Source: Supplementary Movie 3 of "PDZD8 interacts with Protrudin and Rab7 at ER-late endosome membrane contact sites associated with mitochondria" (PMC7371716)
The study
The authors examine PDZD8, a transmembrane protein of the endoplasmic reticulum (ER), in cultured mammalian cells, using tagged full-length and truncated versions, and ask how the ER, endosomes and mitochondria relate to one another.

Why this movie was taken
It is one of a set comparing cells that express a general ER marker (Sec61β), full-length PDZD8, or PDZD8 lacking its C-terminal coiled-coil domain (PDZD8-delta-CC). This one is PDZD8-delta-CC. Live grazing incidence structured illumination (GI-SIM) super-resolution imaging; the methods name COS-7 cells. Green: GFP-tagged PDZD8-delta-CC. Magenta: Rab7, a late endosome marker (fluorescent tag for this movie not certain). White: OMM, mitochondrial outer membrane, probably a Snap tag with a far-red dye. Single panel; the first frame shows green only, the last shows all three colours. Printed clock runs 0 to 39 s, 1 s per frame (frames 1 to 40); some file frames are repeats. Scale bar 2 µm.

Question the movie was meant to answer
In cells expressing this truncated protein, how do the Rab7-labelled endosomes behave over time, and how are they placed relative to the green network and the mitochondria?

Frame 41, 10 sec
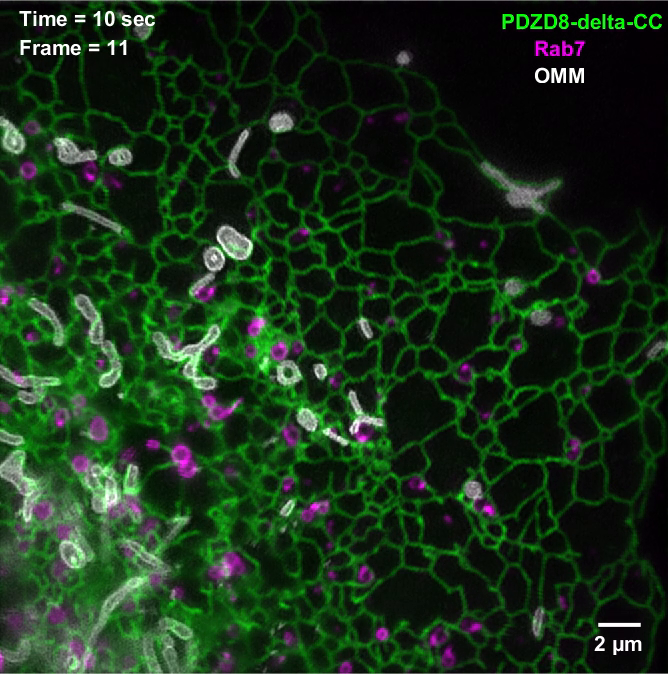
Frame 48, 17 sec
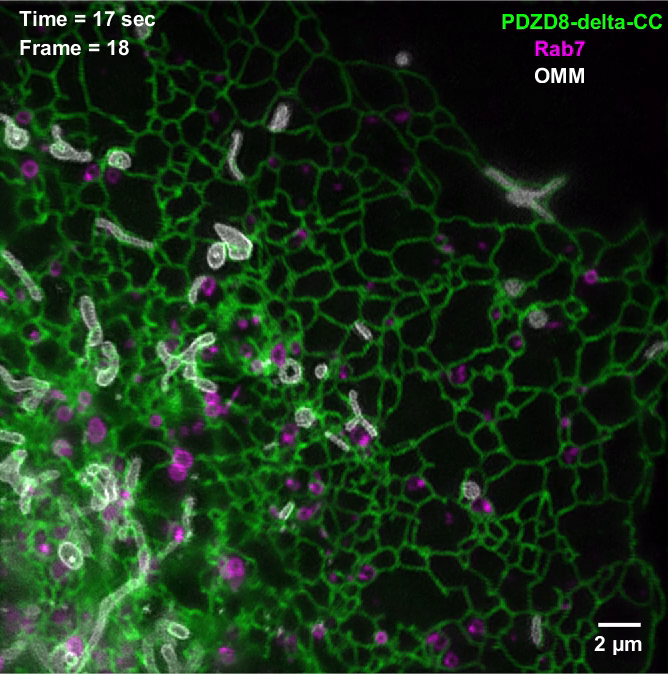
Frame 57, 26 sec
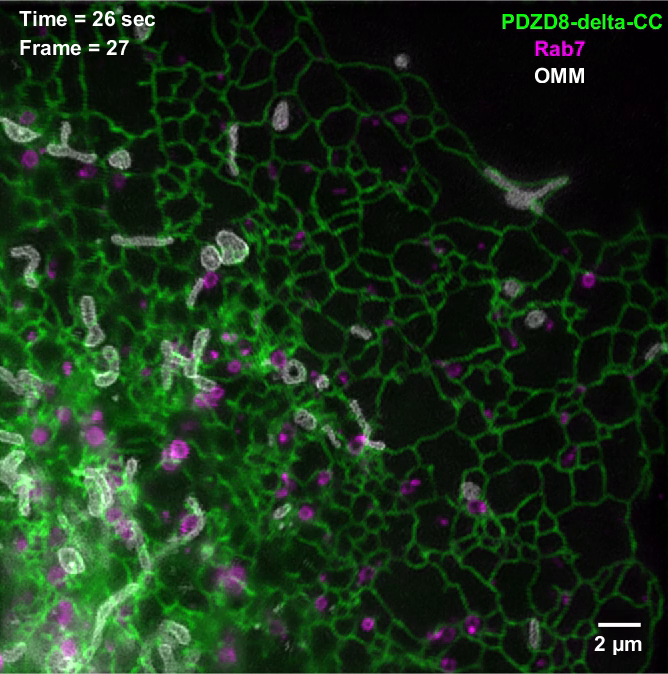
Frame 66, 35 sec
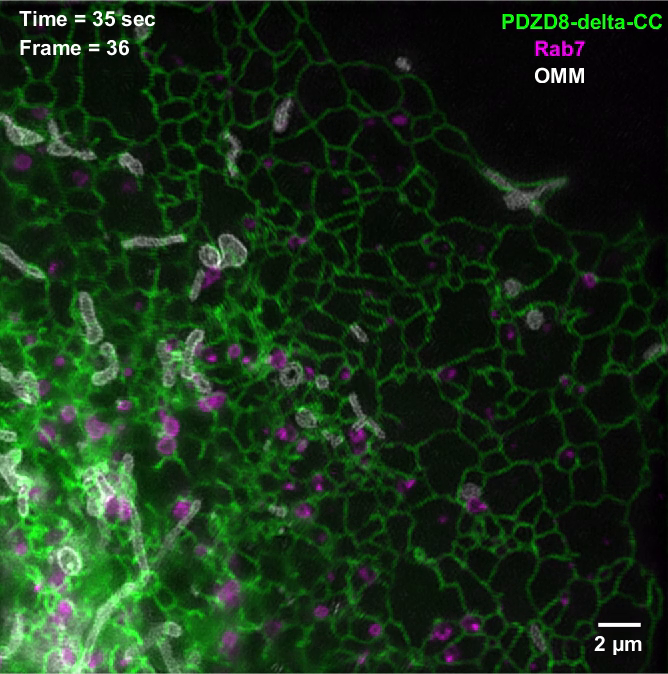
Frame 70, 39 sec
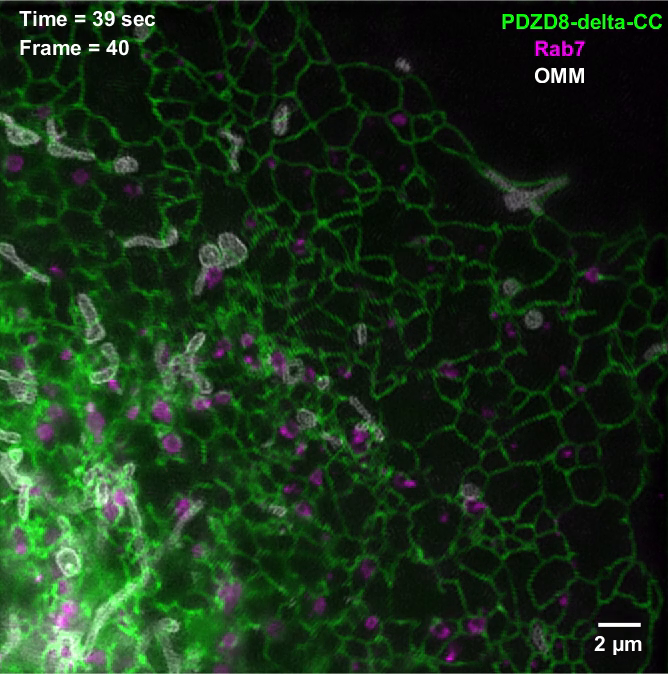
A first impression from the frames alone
Mitochondrial branch kinks and curls at the site of a resident endosome, then straightens without losing it. Seen: a compact Rab7 body is on the branch by 13 s. The branch bends there by about 15-17 s, hooks around the body at 25-29 s and straightens from about 31-33 s, with the endosome still near the tip. The endosome looks larger and more ring-like later. Inference: the endosome may be a mechanical pivot, with a flexible tether or shared motor load bending the mitochondrion, and it does so without a visible coat of truncated PDZD8. Crowding or an ER cage could give the same pattern.

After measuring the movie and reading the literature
Mitochondrial arm curls around an endosome, then straightens
In one living cell, one mitochondrial arm kinked twice beside a late endosome, the second time curling around it, and then straightened with the endosome still near its tip; whether the endosome caused the bending is untested, and other mitochondria bend with no endosome near.

The cause of this bending is untested: the movie has no microtubules, actin or depth information, and no motor inhibition or PDZD8 depletion. What is seen is one event in one cell. A mitochondrial arm is nearly straight at 9-11 s. A Rab7 body is on it at 12-13 s, the arm kinks there at 14 s, reaches about 67 degrees at 16 s and relaxes to about 24 degrees by 21 s. It bends again, curls around the endosome to about 85 degrees at 28 s, and straightens at 31-32 s. The endosome stays beside the arm to 39 s. The first reader was right in outline, but there are two bends and the endosome shifts along the arm. Its apparent enlargement is ambiguous because another Rab7 body overlaps it early.

Contact before kinking, with the endosome inside both bends, fits a pivot. Elsewhere, Rab7 bodies near sharp bends also tend to lie on the inner side. Against this, only 21 of 132 bend clusters in Movie 2 and 4 of 45 in Movie 1 lie within 0.6 µm of Rab7. In Movie 2, where colours separate best, the excess over local random placement is slight (16.0 versus 12.5% of points). There, one mitochondrion was V-shaped before an endosome settled in it, and another formed a hairpin and straightened with none in its crook. The strong enrichment computed for the main movie is rejected, because most of those traces were ER or Rab7 rather than mitochondria. An ER link and a small outer-membrane spur on the outside of the bend at 29-32 s show that ER is nearby and may pull. The arm's apparent lengthening before the kink could be movement or focus.

A similar hook with Rab7 signal opens in one Sec61b mitochondrion, so overexpressed PDZD8 may not be required. Automatic tracking could not prove that it is the same endosome, and endogenous PDZD8 and overexpressed Rab7 remain. Movie 4 adds one bend beside a PDZD8 ring, without uncurling.

The nearest known result is in the source paper. Fig. 5b shows a mitochondrion around a full-length-PDZD8 endosome flattening by 30-32 s with the endosome still beside it. The passages read treat this as persistent association and use Movie 3 for endosome motility. Cytoskeletal bending of mitochondria is known (PMC10008531). What remains is one example with delta-CC, one resembling it with Sec61b, and a caution: an endosome retained in a curling mitochondrion may not by itself be a sign of PDZD8 tethering.

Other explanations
1. Endosome as pivot or shared motor load (about 25%). For: 1 of 1 arm has contact before kink and the endosome inside both bends; inner-side bias elsewhere. Against: it shifts along the arm; only 21 of 132 bend clusters in Movie 2 and 4 of 45 in Movie 1 are within 0.6 µm of Rab7; 2 counterexamples. Untested: motors, tether.
2. ER link pulling the apex and releasing (about 10%, may act together). For: outer-side ER link and OMM spur at 29-32 s. Against: no equally clear single link in the 14-16 s kink; n = 1; incomplete colour separation.
3. Projection overlap without contact (about 5%). For: no axial data. Against: about 26 s of adjacency with the arm outlining the endosome.
4. Effect specific to PDZD8-delta-CC: disfavoured, by one Sec61b mitochondrion and the Fig. 5b example with full-length PDZD8; not excluded statistically.

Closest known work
Nearest: PMC7371716 (source, opened in passages, Fig. 5b viewed). Same: curled mitochondrion straightens with the endosome retained. Differs: full-length PDZD8 coat, shown as persistent contact. What is left as new: one example with delta-CC and one similar-looking Sec61b example, both without a visible full PDZD8 coat on the endosome.
PMC10008531 (opened in passages): mitochondrial curvature fluctuates over seconds to minutes; nocodazole slows it; actin and vimentin increase bending. Offers a cause without endosomes.
PMC6333918 (opened in passages): Rab7a endosomes stay on axonal mitochondria for long periods; bending not described in passages read.
PMC5670236 (opened in passages): live SIM of lysosome-mitochondrion interactions; curling not described in the passages returned.
PMC7478960 (abstract only): KIF5B-driven mitochondrial tubulation at ER contacts.
PMC6209448: not available.

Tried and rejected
Whole-field bend test (10 frames per movie; sharp-bend points within 0.6 µm of Rab7 versus local random shifts):
- Main: 39.8% versus 10.1% (39.3% versus 10.3% without this arm). Rejected: of the 26 'near' bends displayed, only a few are bent mitochondria; most are ER/Rab7 overlap. Of the 33 'away' bends most look genuine, though mitochondria recur between frames and at least two lie in a fork beside Rab7 (unblinded).
- Movie 1: 5.7% versus 2.8%; 4 of 45 clusters. Weak: same colour mixing, and the obvious hook was not fully traced.
- Movie 2, cleanest colours: 16.0% versus 12.5%; 21 of 132 clusters. No confidence interval; frames not independent.
Main-movie inner-side fraction (87%) rejected for the same contamination. Movie 1 automatic endosome tracking failed as proof: jumps up to 12 px and peak signal falling from 46 to 14. A shed mitochondrial vesicle at the spur is not claimed.

